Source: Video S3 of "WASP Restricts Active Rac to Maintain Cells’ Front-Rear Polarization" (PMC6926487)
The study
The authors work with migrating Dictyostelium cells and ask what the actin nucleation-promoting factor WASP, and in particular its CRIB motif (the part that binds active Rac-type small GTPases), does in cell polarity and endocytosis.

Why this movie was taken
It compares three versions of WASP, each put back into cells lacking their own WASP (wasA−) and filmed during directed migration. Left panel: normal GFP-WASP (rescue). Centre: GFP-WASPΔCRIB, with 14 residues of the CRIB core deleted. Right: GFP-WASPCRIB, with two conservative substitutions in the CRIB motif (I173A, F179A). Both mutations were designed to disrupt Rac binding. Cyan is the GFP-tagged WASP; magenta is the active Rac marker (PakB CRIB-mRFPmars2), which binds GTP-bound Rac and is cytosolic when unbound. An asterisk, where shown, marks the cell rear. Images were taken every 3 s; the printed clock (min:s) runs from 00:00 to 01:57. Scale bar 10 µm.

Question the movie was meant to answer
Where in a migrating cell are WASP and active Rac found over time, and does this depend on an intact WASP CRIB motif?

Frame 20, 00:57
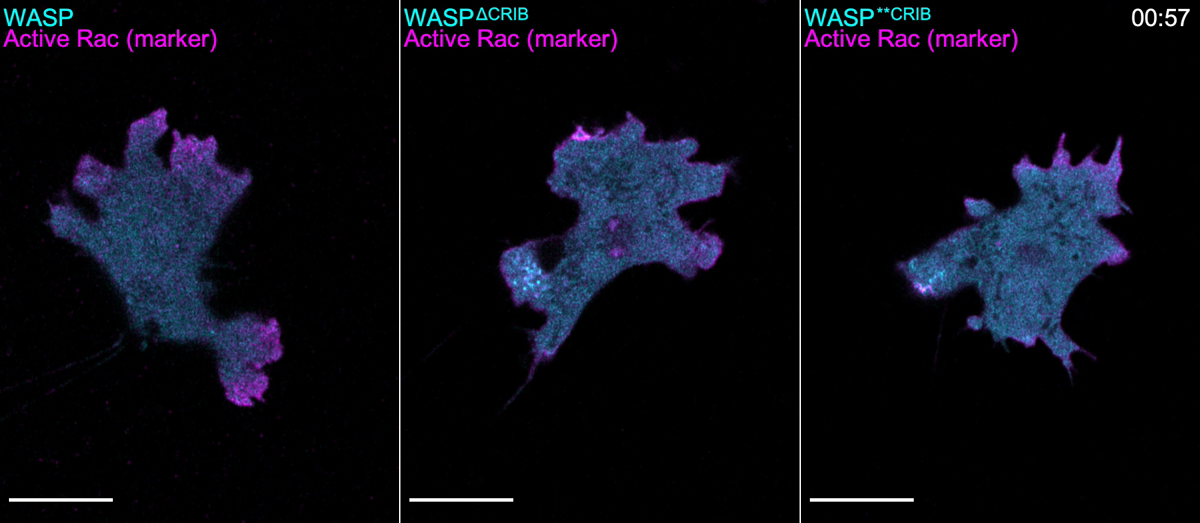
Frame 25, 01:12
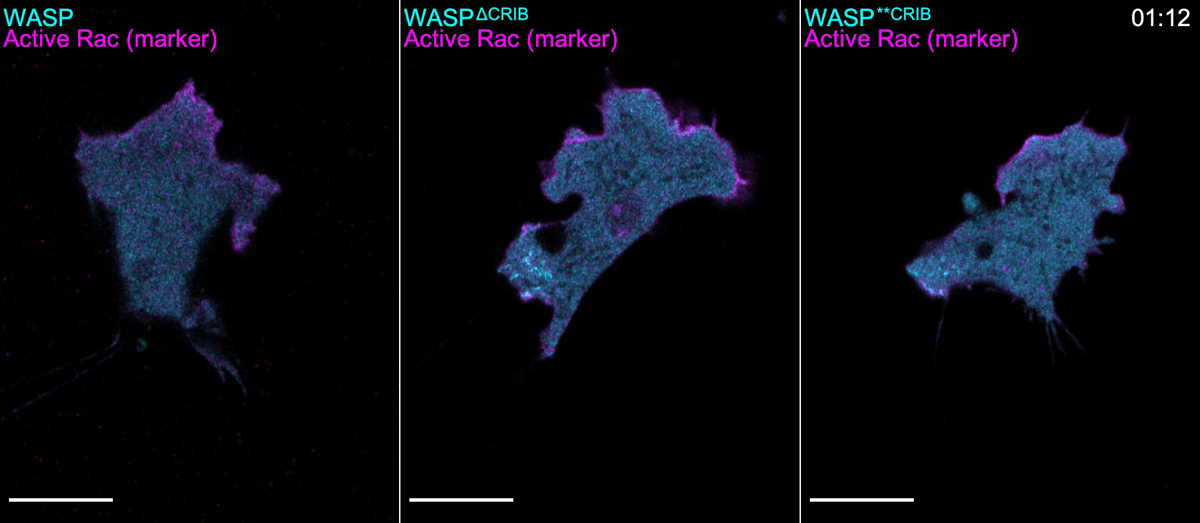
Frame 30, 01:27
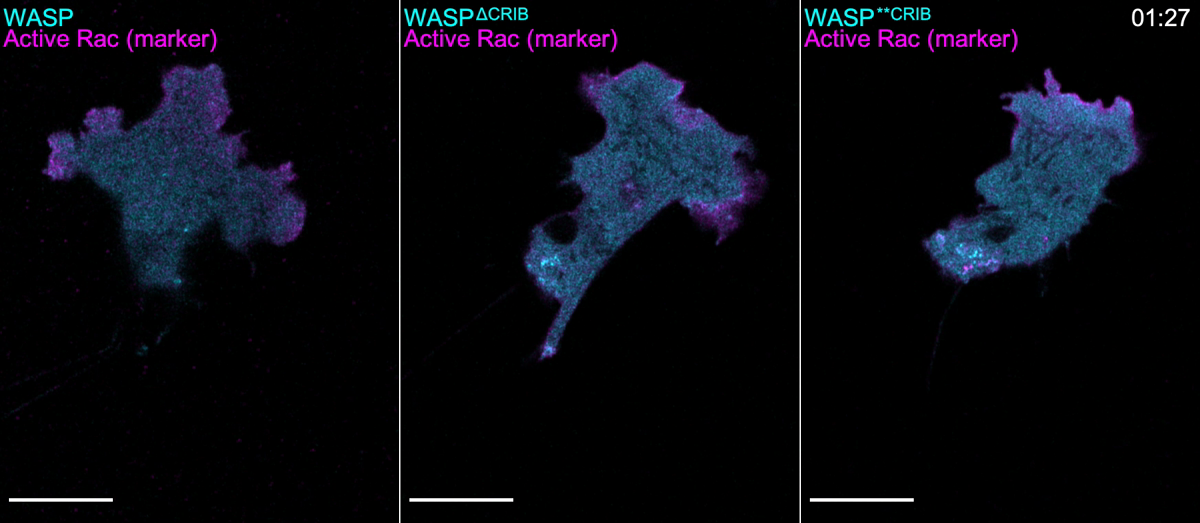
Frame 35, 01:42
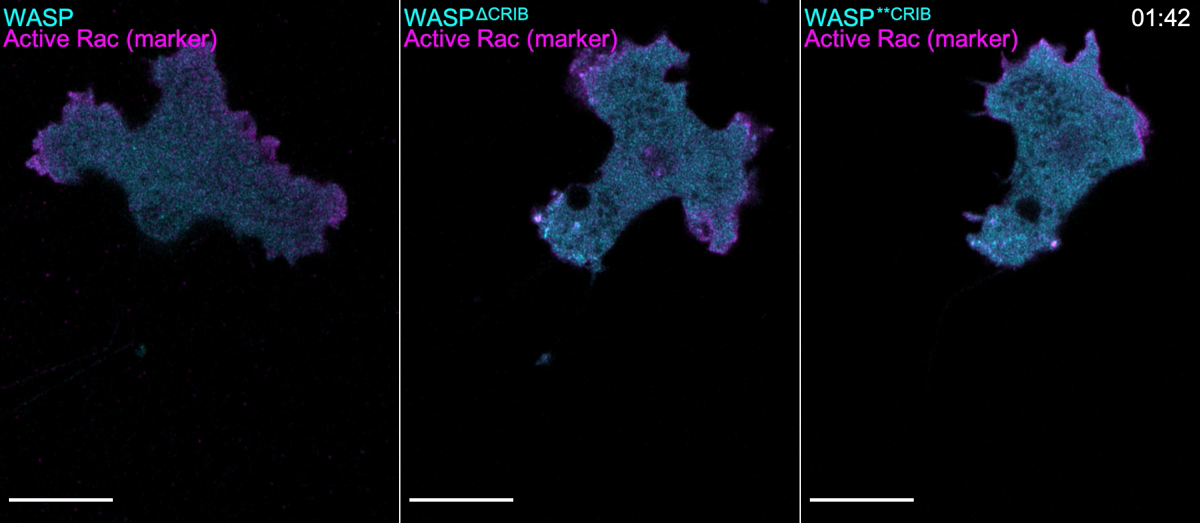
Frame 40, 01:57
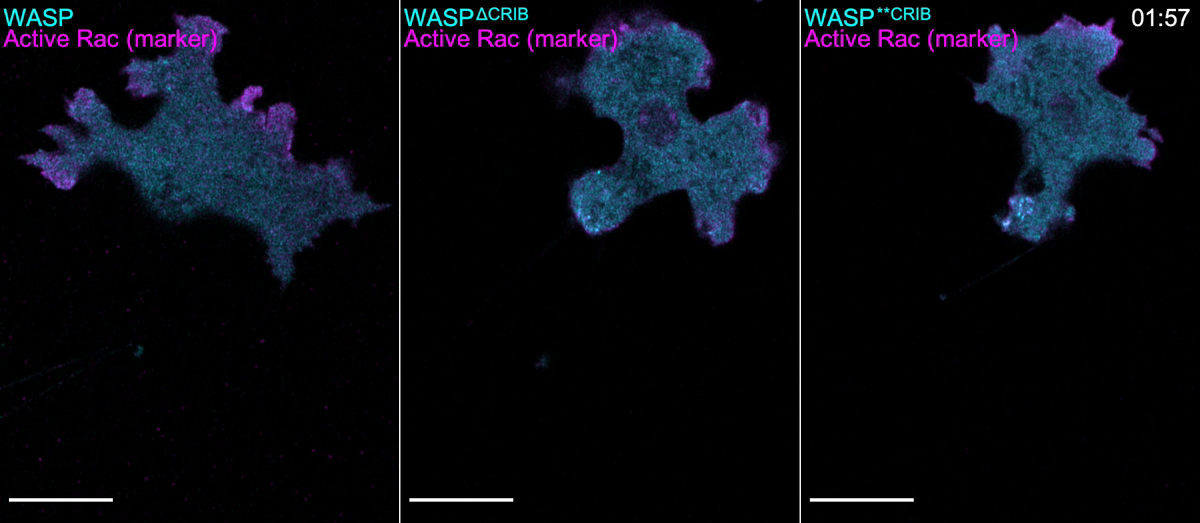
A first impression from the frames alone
Rac marker at mutant rears comes and goes in repeated bouts that do not track the amount of WASP. In the frames, Rac marker beside rear WASP in ΔCRIB appears around 00:48, again about 01:03-01:21 and again about 01:36-01:54, while the WASP clusters stay throughout. In CRIB it fades by 00:24 although puncta remain, rises while bright puncta are few (00:51-01:00), and is strongest near 01:30 once puncta have recovered. If lost capture by the CRIB simply let Rac leak, Rac should scale with WASP. Recurring bouts suggest instead that the rear with unbuffered Rac behaves like a weakly excitable front: Rac ignites, spreads a little and is switched off, with WASP sites as places where ignition is easy. This is inference from one cell per mutant and only three or so bouts.

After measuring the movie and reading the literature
Rear Rac flares on and off in WASP mutants
In two filmed amoebae (one per mutant) whose WASP cannot bind Rac, active Rac at the cell rear rose and fell two or three times in two minutes, following WASP for most of the time in one cell and only inconsistently in the other.

What cannot be tested comes first. This movie has one cell per mutant, no actin or volume marker and only two or three bouts per cell, so neither excitability nor any other cause can be shown.

What is seen is that Rac marker at the rear rises and falls in 2 of 2 mutant cells. I divided the rear signal by body cytosol in each frame to cancel bleaching. In ΔCRIB rear Rac is on at the start, off near 18-27 s, on again with a peak at 48 s, off at 87-93 s and on at 99-114 s; the reader's first two bouts are one. In CRIB it is low at 24-48 s, then peaks near 60, 90 and 111-117 s. WASP puncta stay sharp through the CRIB low phase. The one wasA- rear filmed was on in 63 of 63 frames, with a different fluorophore. Rescue and wild-type rears show almost no Rac (Fig 5B).

The claim that Rac does not track WASP fails for most of the ΔCRIB cell: detrended r=0.71 at zero lag (p=0.006), though only 0.42 (p=0.12) before detrending, and 0.68-0.86 with local-cytosol correction. Part of this may be the bulb changing height, because local cytosol falls as both peak. The final bout is uncoupled (r=0.10). In CRIB coupling changes sign by window (0.58, -0.42, 0.75). In space the two overlap in every frame of both cells.

One event favours excitability: a Rac patch in CRIB moves steadily along the rear, about 6 µm in 27 s relative to the vacuole. WASP is also raised there, so it may be a moving WASP-actin structure. Against excitability are the lack of a dependable period and of any Rac lead at 3 s. I favour turnover of rear actin structures, as inference: Fig 4 shows mutant puncta carrying Arp2/3 with mean lifetimes of 36-53 s.

The paper covers much of this. It states that mutant WASP and Rac have distinct dynamics, shows the CRIB dissociation in Fig 5D, and scores rear Rac in 77-78% of mutant frames and 88% of wasA- frames in Fig 5F. So off-frames are not unique to the mutants. It gives no time course. Oscillating and fluctuating active Rac in Dictyostelium is known (PMC11658709). What is left is a modest description of intermittent rear Rac in two cells. Many cells with a volume marker and an actin reporter would decide its cause.

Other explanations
(1) Weakly excitable rear (about 20%). For: on/off flares in 2 of 2 mutant cells and one Rac patch moving at about 0.23 µm/s relative to the rear vacuole. Against: two or three bouts per cell, no dependable period, no Rac lead over WASP at 3 s (intervals span zero). Threshold, refractory gap and wave collision were not testable. 
(2) Changing contact or height of the bulb in the confocal plane (about 20%; likely contributes in ΔCRIB at 42-54 s). For: local rear cytosol falls (0.51-0.65 of body, frames 14-19) just as both colours peak. Against: cannot explain sharp WASP with little Rac in CRIB, or Rac up and WASP down at 99-114 s in ΔCRIB. Needs a volume marker or z-stack; cannot be run.
(3) Rac leak simply proportional to lost capture (about 5%). For: ΔCRIB correlation. Against: CRIB mid-movie r=-0.42 and the last ΔCRIB bout. The authors' model does not strictly demand proportionality.
(4) Bleaching, bleed-through, repeated frames, display (rejected as sole cause): recovery after troughs, green puncta without strong red, no repeated frame.

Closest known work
Nearest: PMC11658709 (passages opened, 2024): active Rac1 in Dictyostelium membrane domains rotates and oscillates (periods 2-5 min) and fluctuates faster inside stable polarised domains. Same organism and active-Rac reporting; differs in vegetative wild-type-background cells and whole-perimeter patterns.
PMC6926487 (source, opened): same cells; distinct dynamics and frame fraction, no bouts.
PMC6413885 (passages opened, 2019): coupled excitable networks with Rac/F-actin feedback make cortical waves in Dictyostelium; not about WASP mutant rears.
PMC5800805 (passages opened, 2018): wasA- enlarged tails with poor retraction.
PMC4758609 (search abstract only): coupled actin oscillators.
Left as new: a short description of intermittent rear Rac and one moving rear patch in CRIB-mutant cells, one cell per genotype.

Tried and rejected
Period by autocorrelation: not robust. Rac lead or lag at 3 s: none; at 9 s ΔCRIB Rac slightly follows WASP (difference 0.049, CI 0.010-0.090), not in CRIB (0.001, CI -0.042 to 0.046). Apparent -24 s best lag in CRIB: edge-sensitive, not used. Rear area and body focus contrast: r at most 0.24 with Rac, but these do not measure bulb height. F-actin against WASP over time in Video S2: rear finder jumped to retraction fibres, not used. First rescue-panel region lay partly off the cell (mean 0.5-0.9 of body), so that control rests also on Fig 5B. ΔCRIB was not tested for a moving patch.

